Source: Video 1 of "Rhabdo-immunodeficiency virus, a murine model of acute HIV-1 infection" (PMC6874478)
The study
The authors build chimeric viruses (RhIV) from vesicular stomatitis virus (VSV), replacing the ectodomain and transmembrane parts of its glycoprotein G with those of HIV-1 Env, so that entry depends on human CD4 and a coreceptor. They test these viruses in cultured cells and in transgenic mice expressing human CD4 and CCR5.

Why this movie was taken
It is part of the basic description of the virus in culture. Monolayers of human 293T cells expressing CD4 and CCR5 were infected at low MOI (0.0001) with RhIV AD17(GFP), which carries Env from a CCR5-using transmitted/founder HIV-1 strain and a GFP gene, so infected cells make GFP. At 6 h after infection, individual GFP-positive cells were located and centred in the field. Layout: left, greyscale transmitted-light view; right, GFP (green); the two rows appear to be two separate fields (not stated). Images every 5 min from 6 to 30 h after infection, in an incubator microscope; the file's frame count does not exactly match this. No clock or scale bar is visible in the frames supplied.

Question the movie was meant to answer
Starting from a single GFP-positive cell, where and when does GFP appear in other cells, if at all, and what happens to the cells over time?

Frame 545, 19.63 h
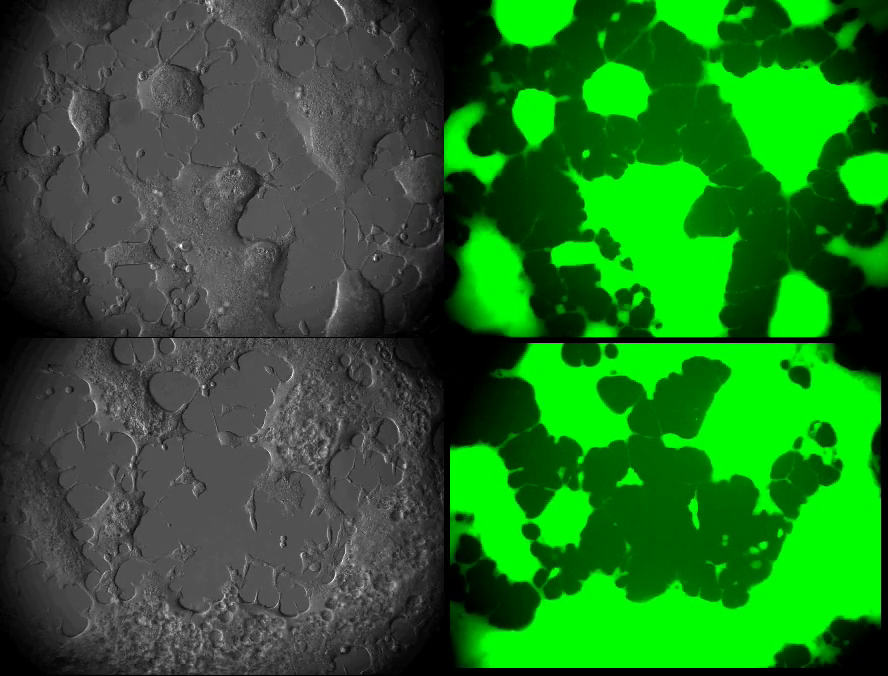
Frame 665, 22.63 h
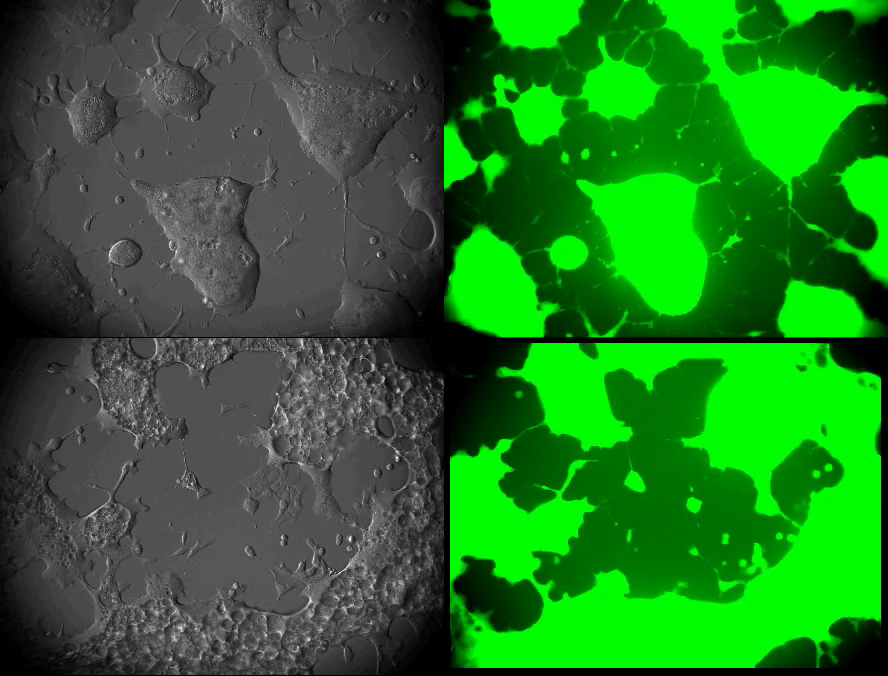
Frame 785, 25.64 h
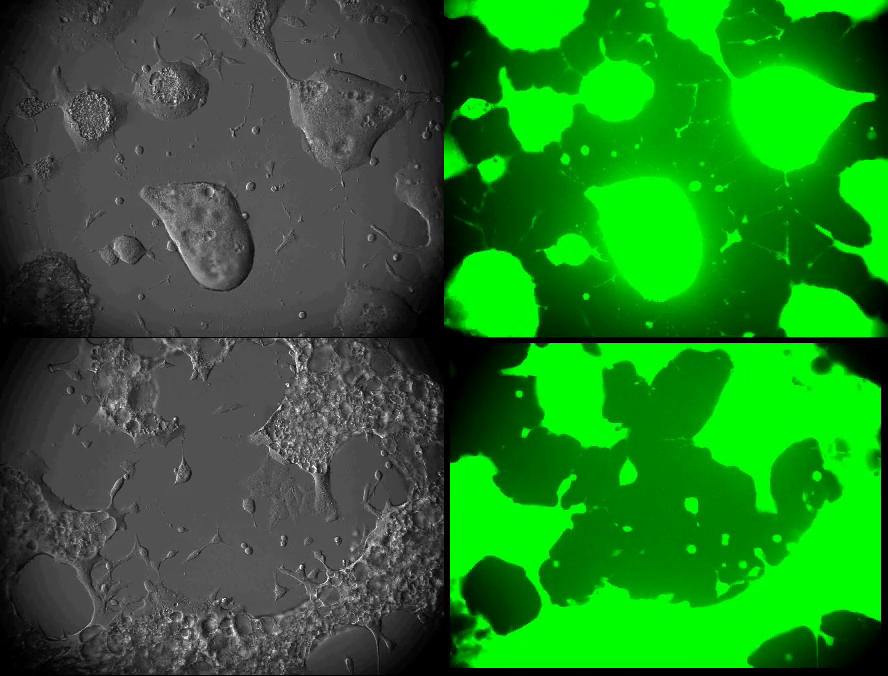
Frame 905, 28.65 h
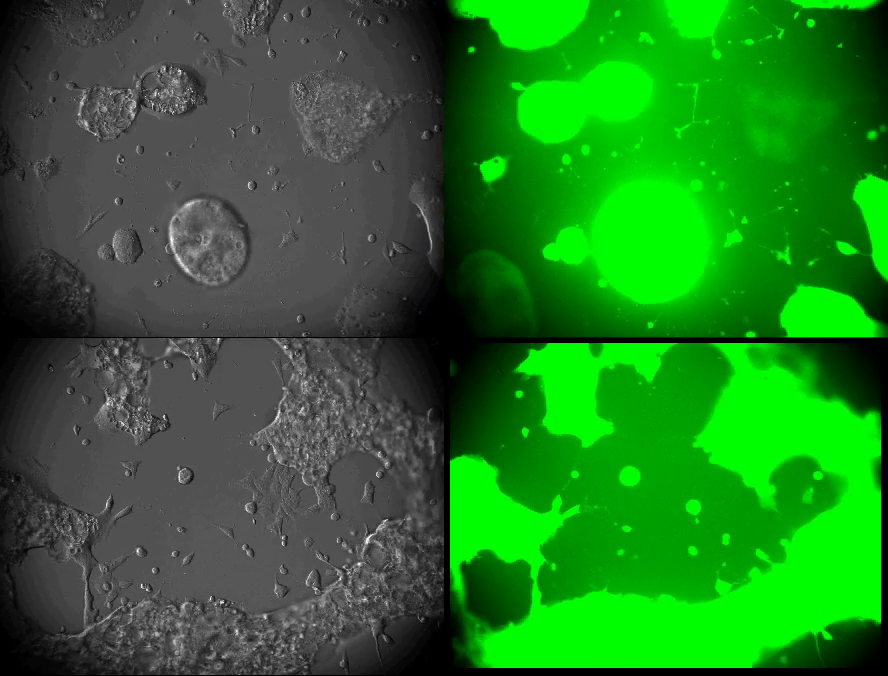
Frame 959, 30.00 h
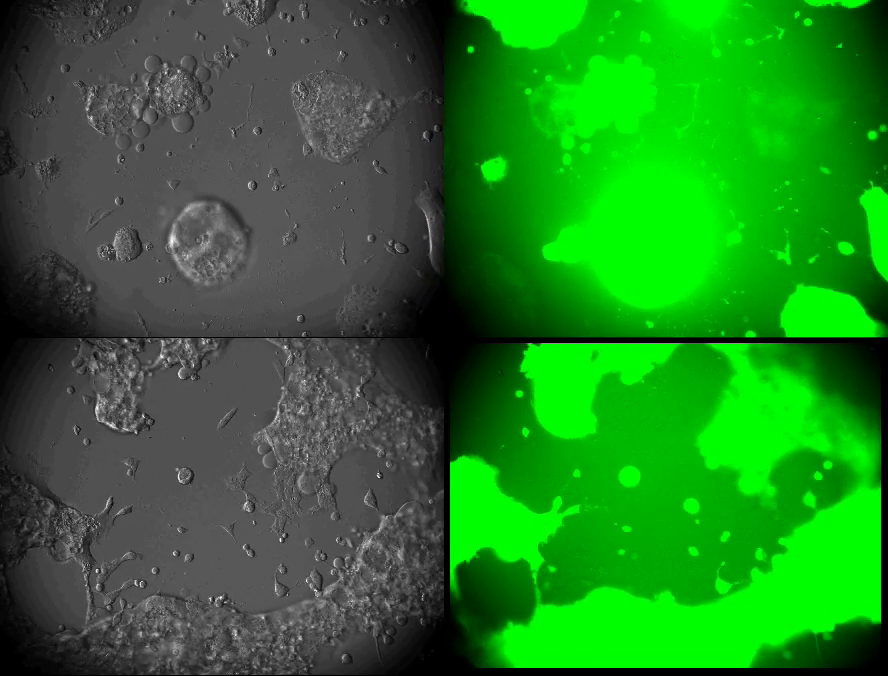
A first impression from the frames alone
One giant syncytium ruptures in a directional GFP plume and leaves an attached ghost. Seen: near 26.6 h a plume leaves the upper side, the bright core is gone by about 27.1 h, and a flattened granular remnant with faint GFP stays in place to 30 h. Its corners had drawn in beforehand. Inference: a local membrane breach under cortical tension expels cytoplasm, while cytoskeleton, nuclei and bound material remain. Programmed lytic death, such as gasdermin or MLKL pores, is possible but not shown. A focal jet favours one large breach over many small pores.

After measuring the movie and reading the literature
A giant fused cell bursts at one corner
One giant cell made by virus-driven fusion released a one-sided cloud of green protein for about ten minutes from the corner where its retracting tail joined it, emptied within half an hour starting from that side, and left an empty granular shell attached to the dish.

One syncytium bursts visibly here, and why it does so cannot be tested: there is no membrane dye, death marker or inhibitor. Of nine large bodies in the upper field, three lose their bright core by 30 h. Only the right-hand one does so with a visible cloud.

Late in infection the fused 293T sheet has pulled apart into giant syncytia. The right-hand one rounds between 25.5 and 26.5 h, circularity rising from 0.59 to about 0.76, while still held by a right-hand tail and an upper-left tether. At 26.54 h GFP rises outside its upper-right edge only. The excess of the strongest direction over the median is 59, 79, 80 and 42 grey levels in frames 821-827. It never passed 5.1 in 29 earlier frames, or 10.7 in 87 measurements round the central syncytium. In transmitted light the same corner turns granular in the first plume frame.

The interior then empties. At equal depth from the edge, the right side falls out of saturation first, then its two neighbouring sectors, then the rest. No clipped core remains by 27.04 h. A faint granular remnant stays attached to 30 h. Debris and a neighbouring syncytium stay sharp and bright, so focus and exposure do not explain it. The observation is confirmed, with the source moved to the upper-right corner.

Some measurements argue for caution. Transmitted-light correlation picks out the right side at 821, but that side was already lowest at 815-817, and the order reverses from 825. The plume peak sits on the free edge beside the tail, not exactly on it, and the tail stays saturated until about 825. Height was not measured, and clipping could hide an earlier leak.

The interpretation is partly supported: a local start is likely. A tear from cortical tension is not shown, and a local patch of gasdermin or NINJ1 lesions would look the same at this sampling of about 5 min. Rounding alone is not enough, since the central syncytium rounds as fully and stays 98% saturated at 30 h. The ghost's contents are unlabelled.

The paper uses this video for cell-to-cell spread and does not describe rupture in the passages found; Figure 1 does not resolve it, and the reporting form is silent. Rupture of viral syncytia is known, nearest in PMC8384103 and for a fusogenic VSV in PMC12390950. What is left is the place and order of a single breach.

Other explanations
1. Programmed lysis starting locally (caspase-3/GSDME, then NINJ1): about 45%, overlapping with the best reading. For: GSDME kills spike syncytia in HeLa cells (PMC8384103); caspase-3 matters in VSV-NDV syncytia (PMC12390950). Against: nothing here; no marker. The first reader's argument that a jet favours one breach over pores is weak, since pores can open first in one place.
2. MLKL necroptosis: under 10%; 293T cells are generally regarded as lacking RIPK3 (established knowledge, not tested).
3. Uniform leak steered by medium flow: about 8%. For: the cloud's peak drifts. Against: interior emptying also starts at that side at matched depth.
4. Thin right corner drops below clipping first: about 10% as a full explanation of emptying order. Matched edge distance argues against it, but height was not measured.
5. Upper-left tether as cause: under 3%; it detaches near 831, after the plume.
6. Focus, glare, bleaching, encoding: under 3%. 823 is on a 20-frame encoding cycle, but 821 already shows the event and the loss lasts.

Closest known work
Nearest opened: PMC8384103 (passages). Spike/ACE2 syncytia grow, form bubbles and finally rupture with LDH release in a real-time movie, by caspase-9/GSDME. Same: growth then rupture. Differs: other fusogen, no replicating virus, no breach site or plume direction in the passages read; its movie was not viewed.
PMC12390950 (opened): VSV-NDV syncytia burst after vacuole enlargement and blebbing. Same: fusogenic VSV chimera. Differs: lung cancer cells, no breach site in passages read.
PMC5289631 (opened): HIV syncytia undergo lysis soon after formation.
PMC2423469 (abstract only): apoptotic death of HIV Env syncytia. PMC10307626, PMC9754625 (abstracts only): NINJ1 membrane rupture.
Left as new: only the location and order of one breach in one RhIV syncytium.

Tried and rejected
My first draft's DIC wave moving right to left: narrowed, because from 825 the right correlates better than the left, and I had no test for calling that shading. Order of emptying by x-fifths: replaced by the matched-depth test, as edges and thickness confound it. Plume test on the bottom-left syncytium: uninformative, as its own moving edges give values up to 44. Lower-field plumes: local-rise maximum 44.9 at 889 against a 95th percentile of 31.8, not interpreted. Hole size or flow rate: impossible with clipping. Ghost refilling: contrast stays 20-25. Tether as trigger: it detaches later. Rounding as sufficient: central syncytium stays full. Searches for focal or tension-driven syncytial rupture gave nothing closer.

